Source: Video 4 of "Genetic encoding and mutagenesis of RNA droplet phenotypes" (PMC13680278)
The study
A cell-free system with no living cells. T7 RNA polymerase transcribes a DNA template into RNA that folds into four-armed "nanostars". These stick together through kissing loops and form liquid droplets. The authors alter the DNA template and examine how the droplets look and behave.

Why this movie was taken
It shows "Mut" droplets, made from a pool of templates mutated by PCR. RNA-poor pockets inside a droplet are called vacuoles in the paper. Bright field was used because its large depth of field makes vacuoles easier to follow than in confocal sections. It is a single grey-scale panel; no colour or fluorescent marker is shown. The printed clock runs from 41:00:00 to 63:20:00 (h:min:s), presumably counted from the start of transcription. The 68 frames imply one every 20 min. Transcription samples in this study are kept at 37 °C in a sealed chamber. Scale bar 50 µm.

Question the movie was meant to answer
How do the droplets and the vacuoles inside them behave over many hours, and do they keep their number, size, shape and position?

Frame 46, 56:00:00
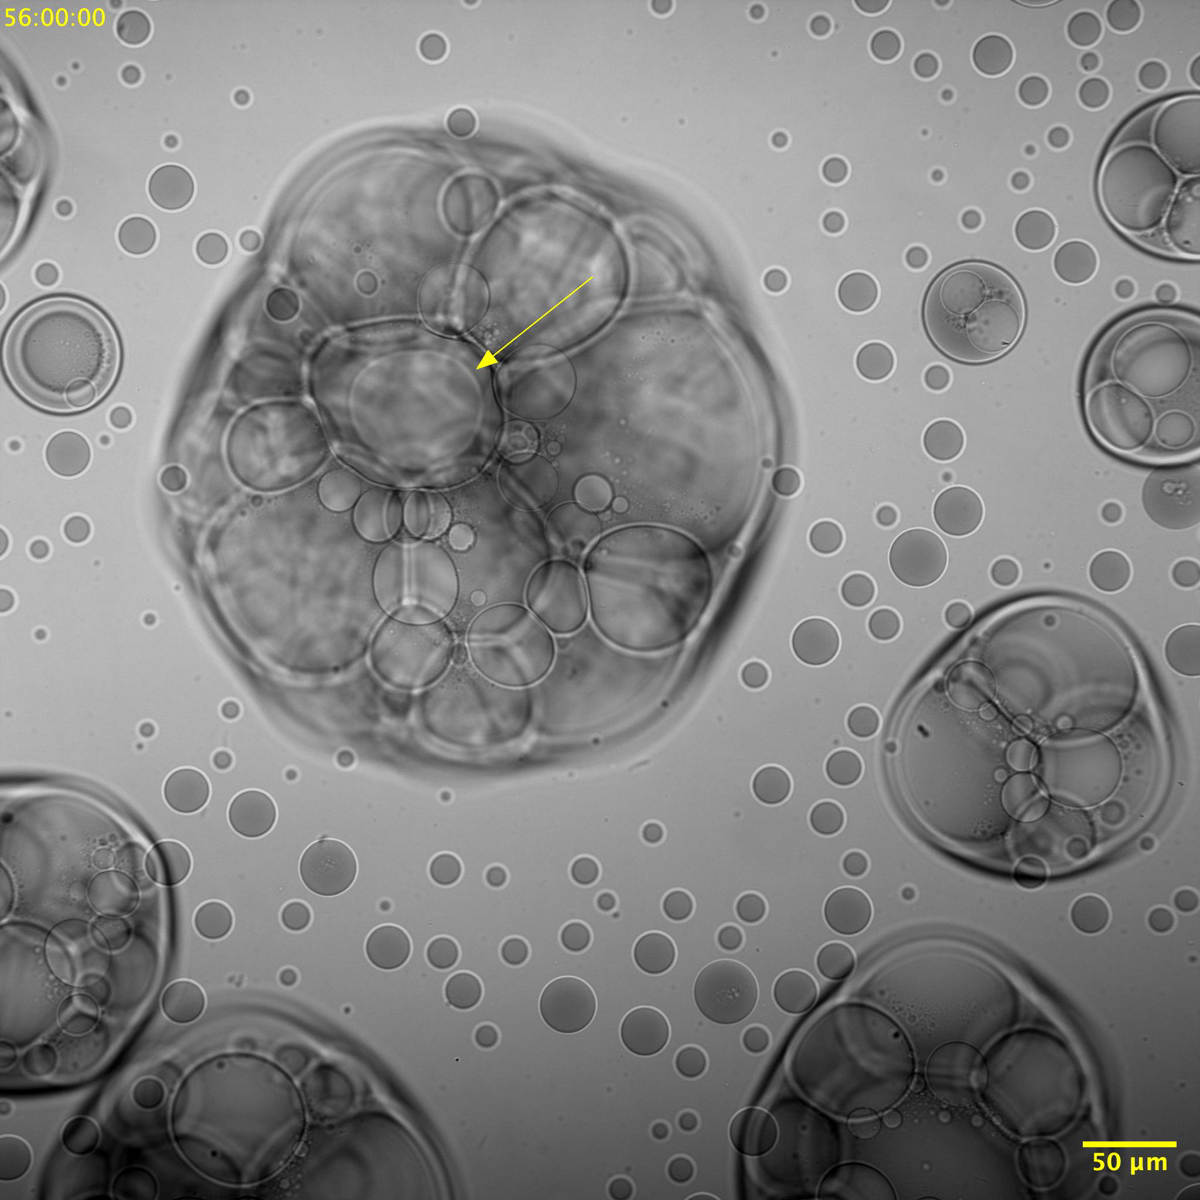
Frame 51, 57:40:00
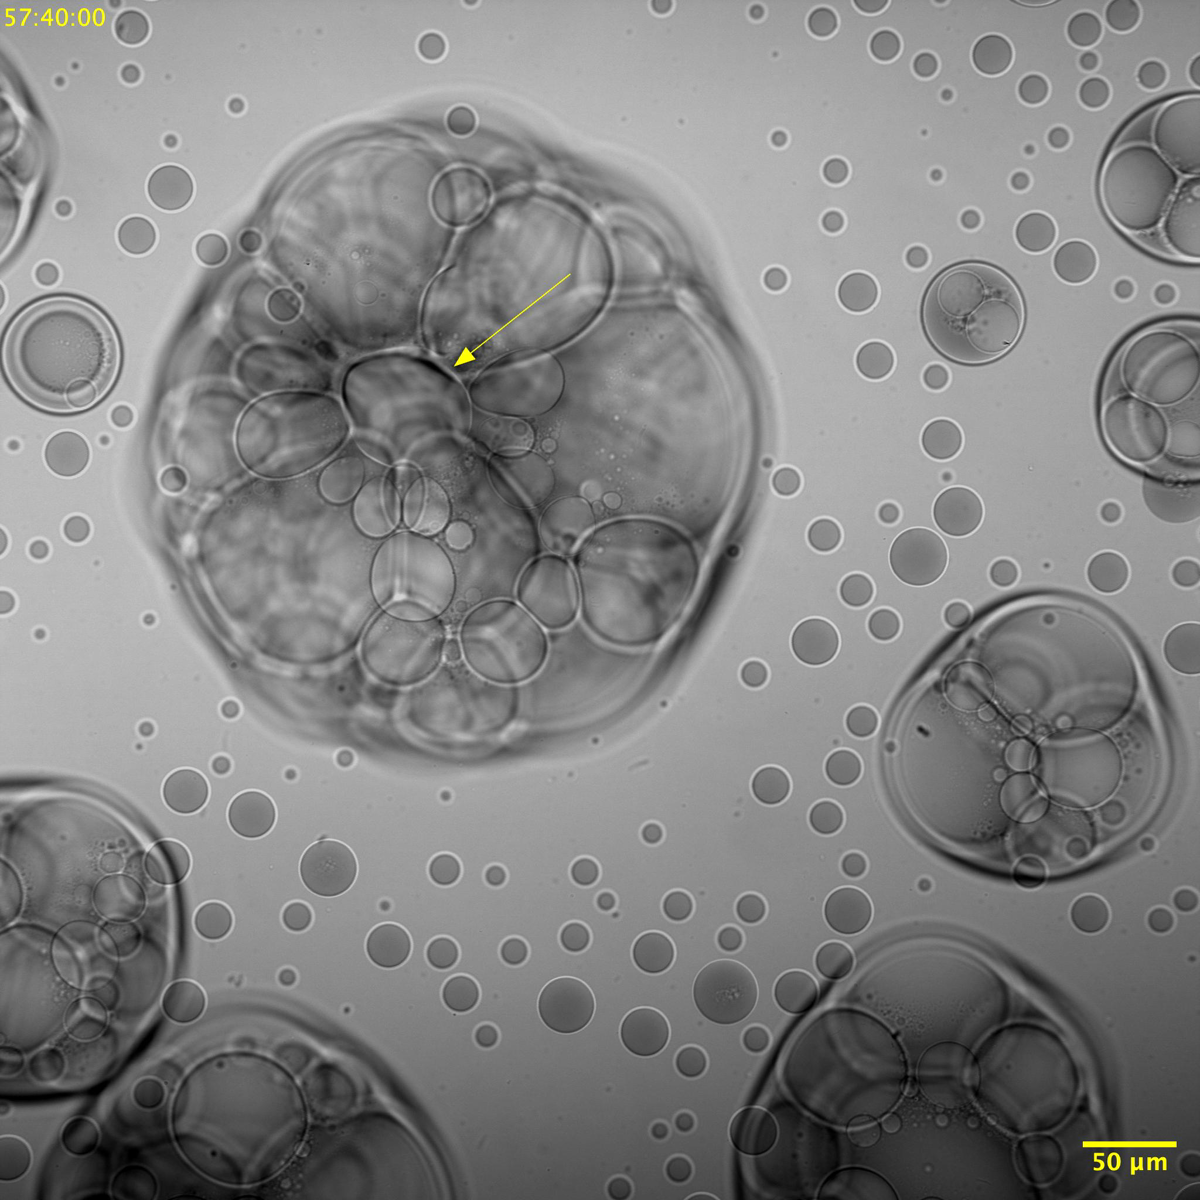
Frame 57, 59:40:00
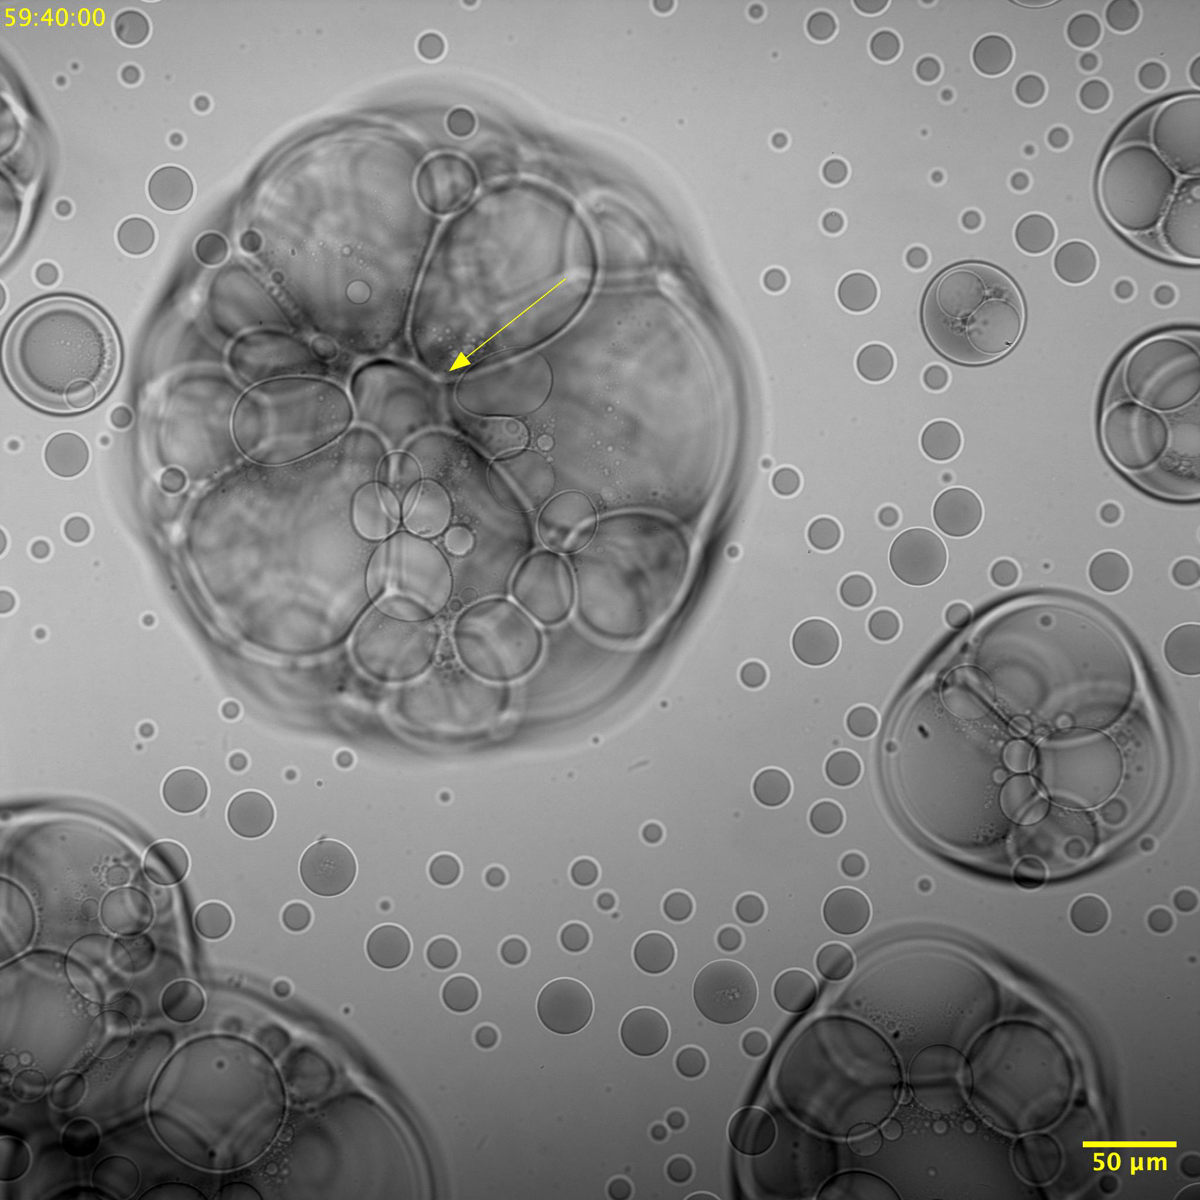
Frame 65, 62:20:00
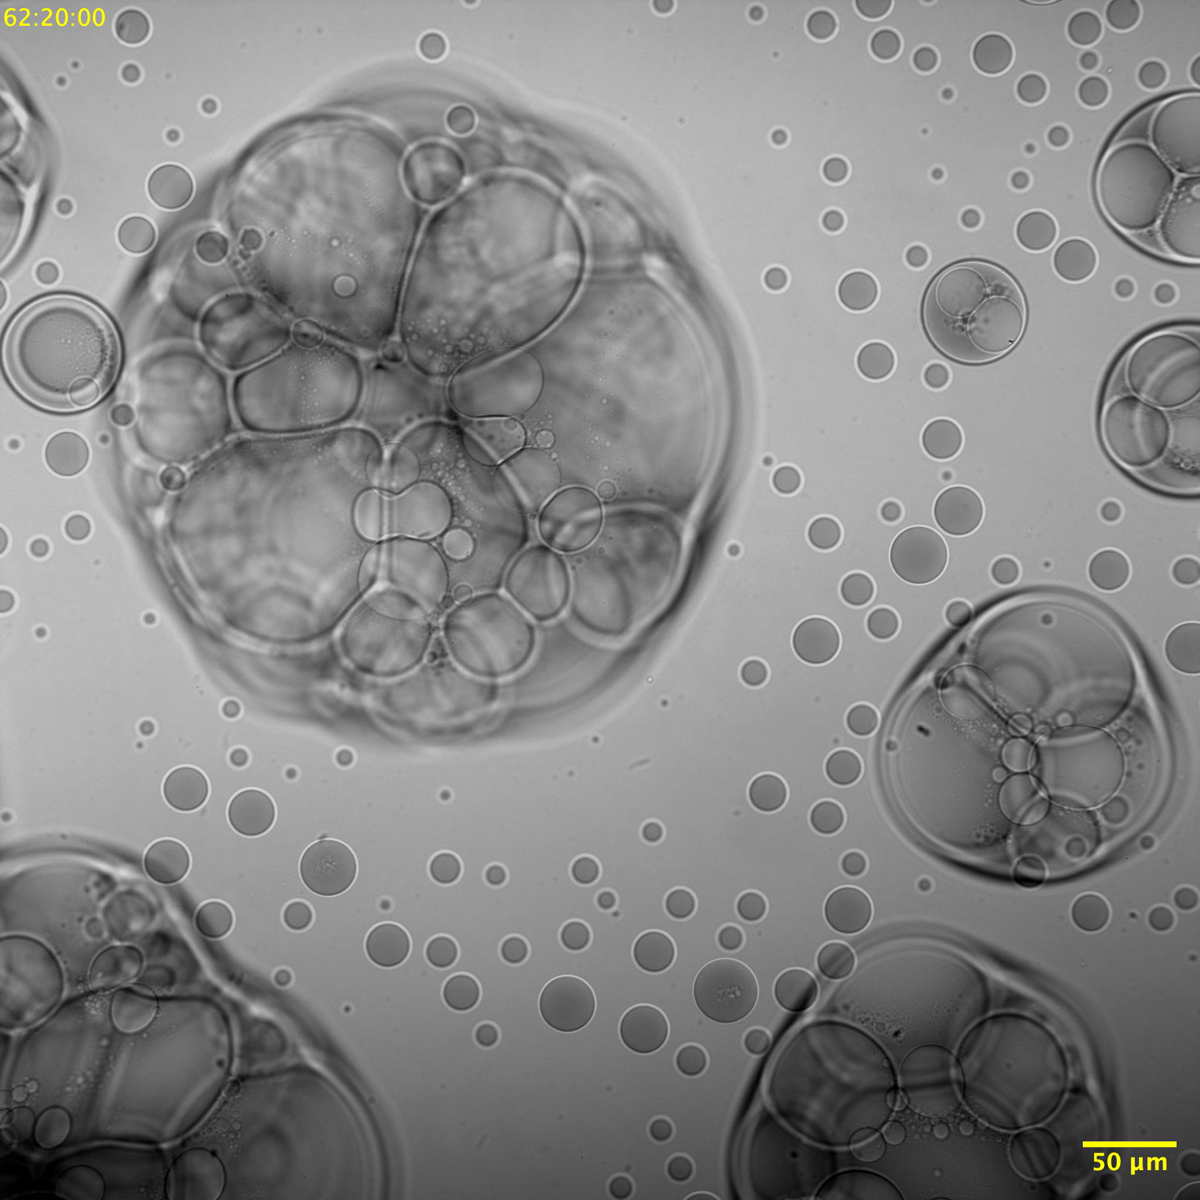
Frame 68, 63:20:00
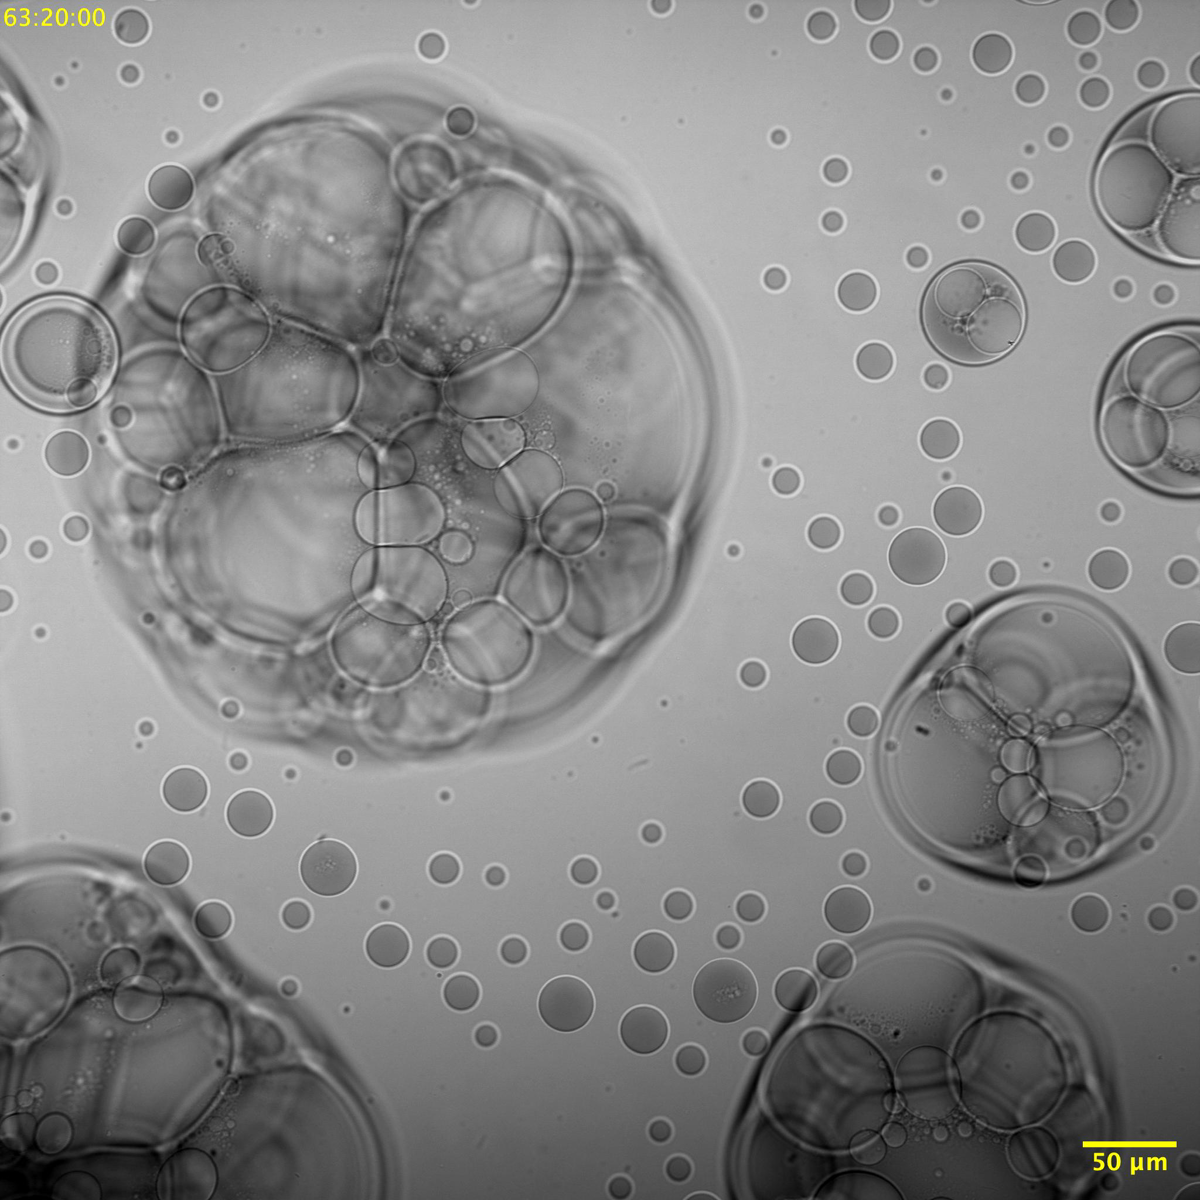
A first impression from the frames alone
A diffuse pale patch foreshadows a film rupture by hours. Frames: a diffuse pale patch lies inside this vacuole by about 58:40 and becomes clearer up to 62:20. At 62:40 it has a definite round edge, then it widens as overlying texture disappears. Inference: the patch may be an RNA film thinning at its centre before it breaks, so rupture could be predicted several hours ahead. The film could separate stacked vacuoles, or it could be squeezed against the chamber surface and then dewet. No comparable patch is evident before the central vacuole opened, so the two ruptures may differ.

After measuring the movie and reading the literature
Pale vacuole patch is not a reliable rupture warning
A smooth pale patch really does appear in one vacuole about five to six hours before a sudden change there, but only one of three lasting patches in the two large droplets examined was followed by such a change, so the patch may be just a clear line of sight and not a thinning film; film thickness was never measured.

The claim needs a film-thickness measurement, which this single-plane movie cannot give. The test I could run, whether such patches precede rupture, came out 1 of 3 lasting patches in two large droplets. Prediction is therefore not supported, and n is small.

In these cell-free droplets, RNA-poor vacuoles are packed in viscous RNA liquid. The pale patch in the lower-left vacuole is real: texture falls from SD 6.5 to 2.7 and grey level rises from 126 to 154 between frames 45 and 53, with no matching step in focus, drift or distant background. It begins around 57:00-57:40, earlier than reported. Its growth curve depends on threshold: nearly flat from frame 57 to 65 at a loose setting, but steady, 9.6 to 19.2 µm over frames 53-65, at a strict one. The second result goes against my reading.

At 62:40 the vacuole changes abruptly, frame difference 4.4 to 11.9, but the whole droplet jumps as well, while another droplet does not. The blurred late edge differs from the crisp ring in the central vacuole at frame 45. An out-of-focus opening is likely, not shown; the movie ends two frames later.

I favour a clear line of sight through one tall vacuole, at about 60%. The patch starts as the droplet rearranges after the central opening. In Video 3 a similar patch grows for 14 h without rupture, and same-time confocal shows a closed, enlarging lumen in its plane. An equally dark neighbour looks mottled in bright field, so mottling lies outside that plane. Against this, the patch is the only lasting strict one in Video 4, and the late disc is roughly centred on it. Real thinning keeps about 25%.

The central vacuole had no strict patch before opening, though a weak, slightly shrinking smooth spot lay about 25 px from the ring centre.

The source paper reports rare vacuole fusion and arrows only the central event; no precursor was found in the text, reviews or SI pages read. The nearest work, on DNA-nanostar vacuoles that pop at the droplet interface, already suggests thinning at the top (PMC10275875). What would be new, a visible warning hours ahead, rests on one vacuole and an unmeasured film. A z-stack or interference measurement would decide.

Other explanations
(1) RNA film thins for hours, then breaks there (about 25%). For: brightening to about 160 against an outside of about 170, steady strict-threshold growth, roughly concentric disc, abrupt event. Against: 0 of 2 patches in Video 3 ruptured; no strict patch before the crisp central opening; no thickness. (2) Film squeezed on the glass and dewetting (about 5%): the late edge is blurred, not in the plane of the small droplets. (3) Focus or lamp drift (<5%): no step in controls. (4) Lensing by an overlying vacuole (about 5-10%): fringes fit; inseparable from the preferred account without a z-stack. Separate question, event at 66: droplet-wide shift without rupture, about 35%; a small pair of vacuoles was fusing at frames 64-66.

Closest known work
Nearest: PMC10275875 (opened, matching passages). Vacuoles in DNA nanostar droplets pop at the droplet interface; the authors say buoyancy likely thins the droplet at its highest point. Differs: enzyme-driven, minutes, no optical precursor in the passages read. PMC9935861 (opened, matching passages): bubble caps are thinnest at the apex and then rupture, measured by interferometry. PMC11289419 (opened, text search): no match for vacuole, hollow, rupture or pop. PMC13680278 (source, opened): vacuole fusion only. Left as new: a possible visible patch hours ahead, n = 1, not demonstrated.

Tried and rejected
My first draft's plateau argument: not robust, the stricter threshold gives steady growth. Optical-flow divergence: unreliable inside a smooth patch. Background box near the droplet edge: misleading, replaced. Loose detector in the right and upper vacuoles: jumps and sticks to box edges. Before the event the loose detector also finds a 17-19 µm smooth spot elsewhere in the same vacuole at frames 41-45, so only the strict threshold is specific. Second-vacuole confocal size and outline search: switched objects, not used.

